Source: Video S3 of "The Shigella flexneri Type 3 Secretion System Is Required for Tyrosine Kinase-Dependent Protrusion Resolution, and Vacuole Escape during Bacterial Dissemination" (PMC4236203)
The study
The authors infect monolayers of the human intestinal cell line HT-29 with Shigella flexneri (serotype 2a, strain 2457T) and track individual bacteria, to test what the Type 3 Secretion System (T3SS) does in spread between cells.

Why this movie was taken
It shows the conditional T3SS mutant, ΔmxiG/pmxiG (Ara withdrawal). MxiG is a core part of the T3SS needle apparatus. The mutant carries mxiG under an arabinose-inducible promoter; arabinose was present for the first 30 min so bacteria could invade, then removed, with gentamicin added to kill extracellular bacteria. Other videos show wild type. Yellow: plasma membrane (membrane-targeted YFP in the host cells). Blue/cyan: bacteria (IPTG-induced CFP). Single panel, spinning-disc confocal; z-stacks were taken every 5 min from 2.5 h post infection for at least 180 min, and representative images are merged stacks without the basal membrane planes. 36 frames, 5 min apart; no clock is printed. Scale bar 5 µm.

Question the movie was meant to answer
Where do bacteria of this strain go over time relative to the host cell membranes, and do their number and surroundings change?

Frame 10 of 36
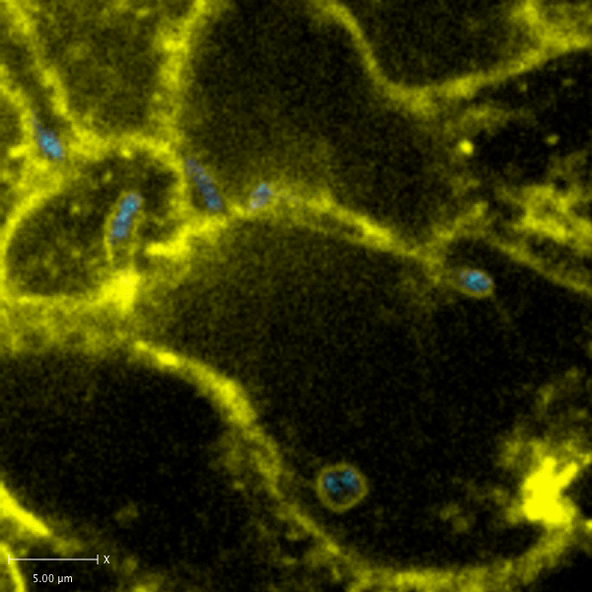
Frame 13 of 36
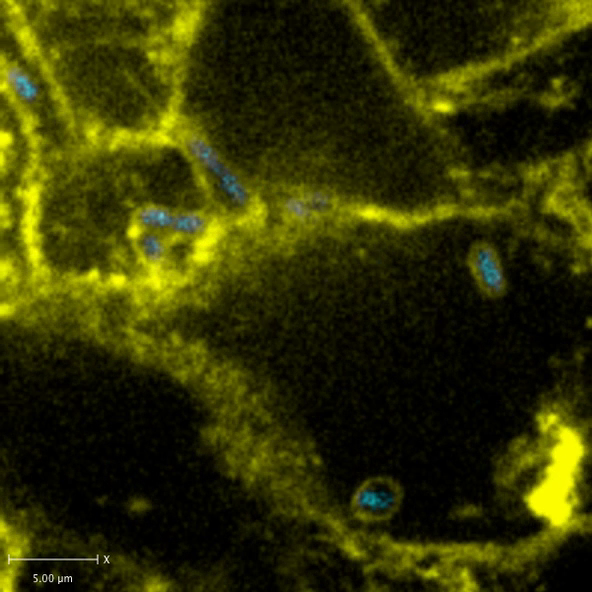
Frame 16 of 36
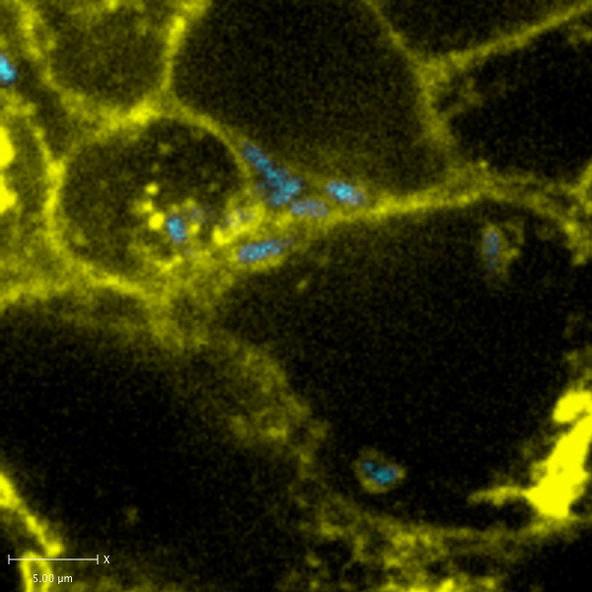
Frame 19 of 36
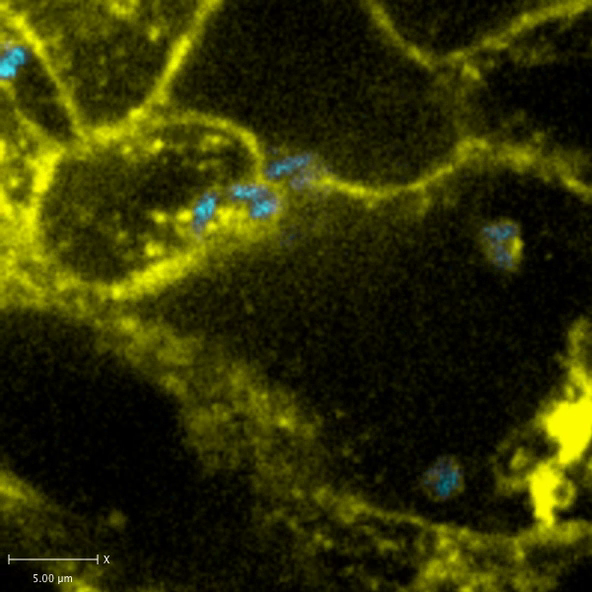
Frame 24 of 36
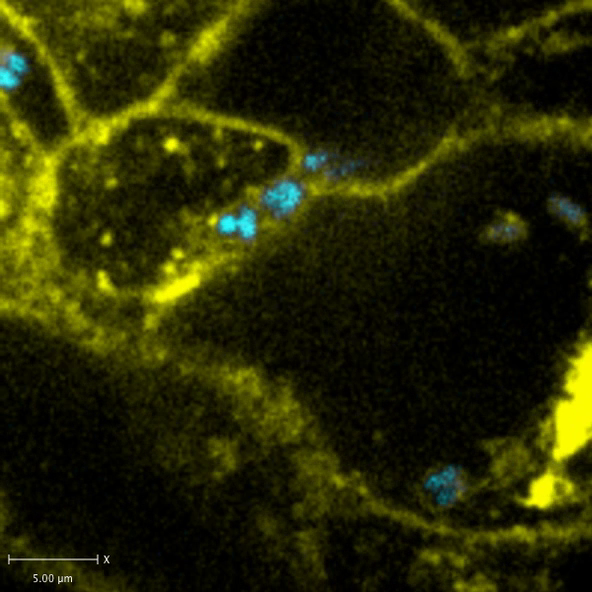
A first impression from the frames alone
The vacuole loses its plasma-membrane marker while its bacteria stay together. Seen: a crisp YFP rim in frames 8-14 weakens by about frames 19-24 and is only scraps in frames 29-36, while nearby cell borders remain clearly visible. Earlier notes estimate a rim loss of about 60% against about 25% at borders. Inference: the host may be maturing the vacuole, removing or degrading YFP-bearing membrane, possibly beginning with one of the two layers. Alternatives are stretching around more bacteria, slow rupture without motility, or focus.

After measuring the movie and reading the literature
Trapped Shigella vacuole dims mostly early
In one vacuole of one movie, the membrane bubble around trapped Shigella lost about 40% of its fluorescent label over roughly half an hour after it formed, more than the average nearby cell border, and later dimmed about as fast as the rest of the image; the cause was not tested and a focus change is not excluded.

Not tested, and not testable here: whether membrane is removed, which layer goes, and what removes it. The movie is a single-colour published merge without full z-volume. The finding rests on 1 of 2 vacuoles in one movie, with 0 clean repeats in 4 other movies.

Shigella that lack a working secretion system enter the neighbouring cell but stay in the resulting vacuole. The first reader saw the oldest vacuole in Video S3 lose its membrane label while its bacteria stayed together, and suggested host maturation.

The dimming is present: the rim falls 64% over the movie and cell borders 41%, more than the 25% first estimated. Against the mean of three borders it has two phases. The ratio drops from 0.75 to 0.45 between frames 6-9 and 13-16, then stays about flat (trend after frame 14, p=0.32). The raw rim falls 38% by frames 13-16. So most vacuole-specific loss comes early, in frames first called crisp, and the late 'scraps' are largely general dimming. This is not robust to the reference: against the top-right border the early drop is 18% and a further drop comes by frames 21-24, nearer to the first reader's timing. The border traces also wander.

A second vacuole in the cell keeps its ratio (p=0.37), although its raw signal falls 16% over frames 9-14, against 42% for the first. Stretching is unlikely, because the ring does not widen and its total label falls. Focus is the main rival: the bacterial area shrinks in the same frames, and its later recovery could be growth.

Folded membrane and a neck sit on the ring in frames 5-8 and are gone by about frame 9. Trimming of surplus membrane is the plainest account, by inference; early maturation or loss of one layer would also fit. Rupture is less likely, because Fig 5A shows a thin ring at 180 minutes, though the late rim in the movie is close to the level around bare bacteria in Video S4.

Video S5 dims only with its image. In Video S4 one bacterium loses its rim almost wholly and stays nearly still; it may be an escape.

The paper shows this vacuole as failed escape and does not discuss its dimming in the passages read. Nearest is Listeria, where donor then recipient membranes are lost; a Shigella study found most entrapped vacuoles keep two membranes. This is a weak, single-vacuole lead.

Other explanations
1. Optical (vacuole changes depth or plane from about f10), about 35%. For: CFP area falls in f10-18 and the vacuole moves. Against: CFP mean is steady; when CFP area recovers in f21-28 the rim ratio does not (0.43-0.46). CFP growth by division could also explain that recovery, so this is not decisive.
2. Bleaching/display dimming plus shifting border reference for the whole change, about 10%. It explains most loss after f14 (V1 -48%, borders -44%), but not a raw 38% fall by f13-16 while no border mean falls to match except the top-right one (117 to 90).
3. Slow rupture or non-motile escape, about 10%. For: S4; Fig 5C has some escapes in this strain; late rim in the movie is near the S4 bare level. Against: ring at 180 min in Fig 5A and bacteria stay clustered.
4. Stretching, under 5%: radius does not grow and total YFP falls.
Loss of exactly one layer is a sub-case of the best explanation, about 10-12%: about half is lost and then a plateau against the border mean, but not against the top-right border.

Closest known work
Nearest: PMC12421892 (opened, passages). Listeria with donor and recipient membranes in different colours: donor membrane breaks and collapses, then the recipient one; PLC-deficient bacteria are trapped in LC3/LAMP1-positive vacuoles. Left as new here: only a partial dimming in one secretion-deficient Shigella vacuole, single colour.
PMC6499538 (opened, passages): Francisella in double-membraned vacuoles after transfer; EEA1 then LAMP1; a secretion mutant ends in residual-body-like compartments. Macrophages, different entry.
PMC12421969 (opened, passages): Shigella IpaC variants; a large majority of entrapped DMVs had two intact membranes in fixed images, which speaks against layer loss as usual.
PMC12165337 (opened, passages): PIK3C3/PI3P and DNM2 at Shigella protrusions and vacuoles. PMC8903249 (opened, passages): IpgB1 and DMV escape, same YFP membrane marker.
PMC4447254 and PMC6056868 (LC3 and Shigella spread vacuoles): tried, not in the open collection, so the most relevant Shigella autophagy work is unchecked.

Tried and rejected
Steady vacuole-specific loss through f36: not supported against the border mean (flat after f14), but supported in part against the top-right border (0.64 to 0.44 from f17-20 to f21-24), so narrowed rather than excluded. Stretching: rejected. Frame drift: global shifts 0-7 px per frame, smaller than the vacuole's jumps. A general fate of this strain's vacuoles: not supported by V2 or S5. S4 as a repeat: not accepted, may be an escape. Weak points: the path can catch neighbours (f20-22, bright blob), border paths wander, CFP pixels carry a compression pattern in red, bleed level uncertain.

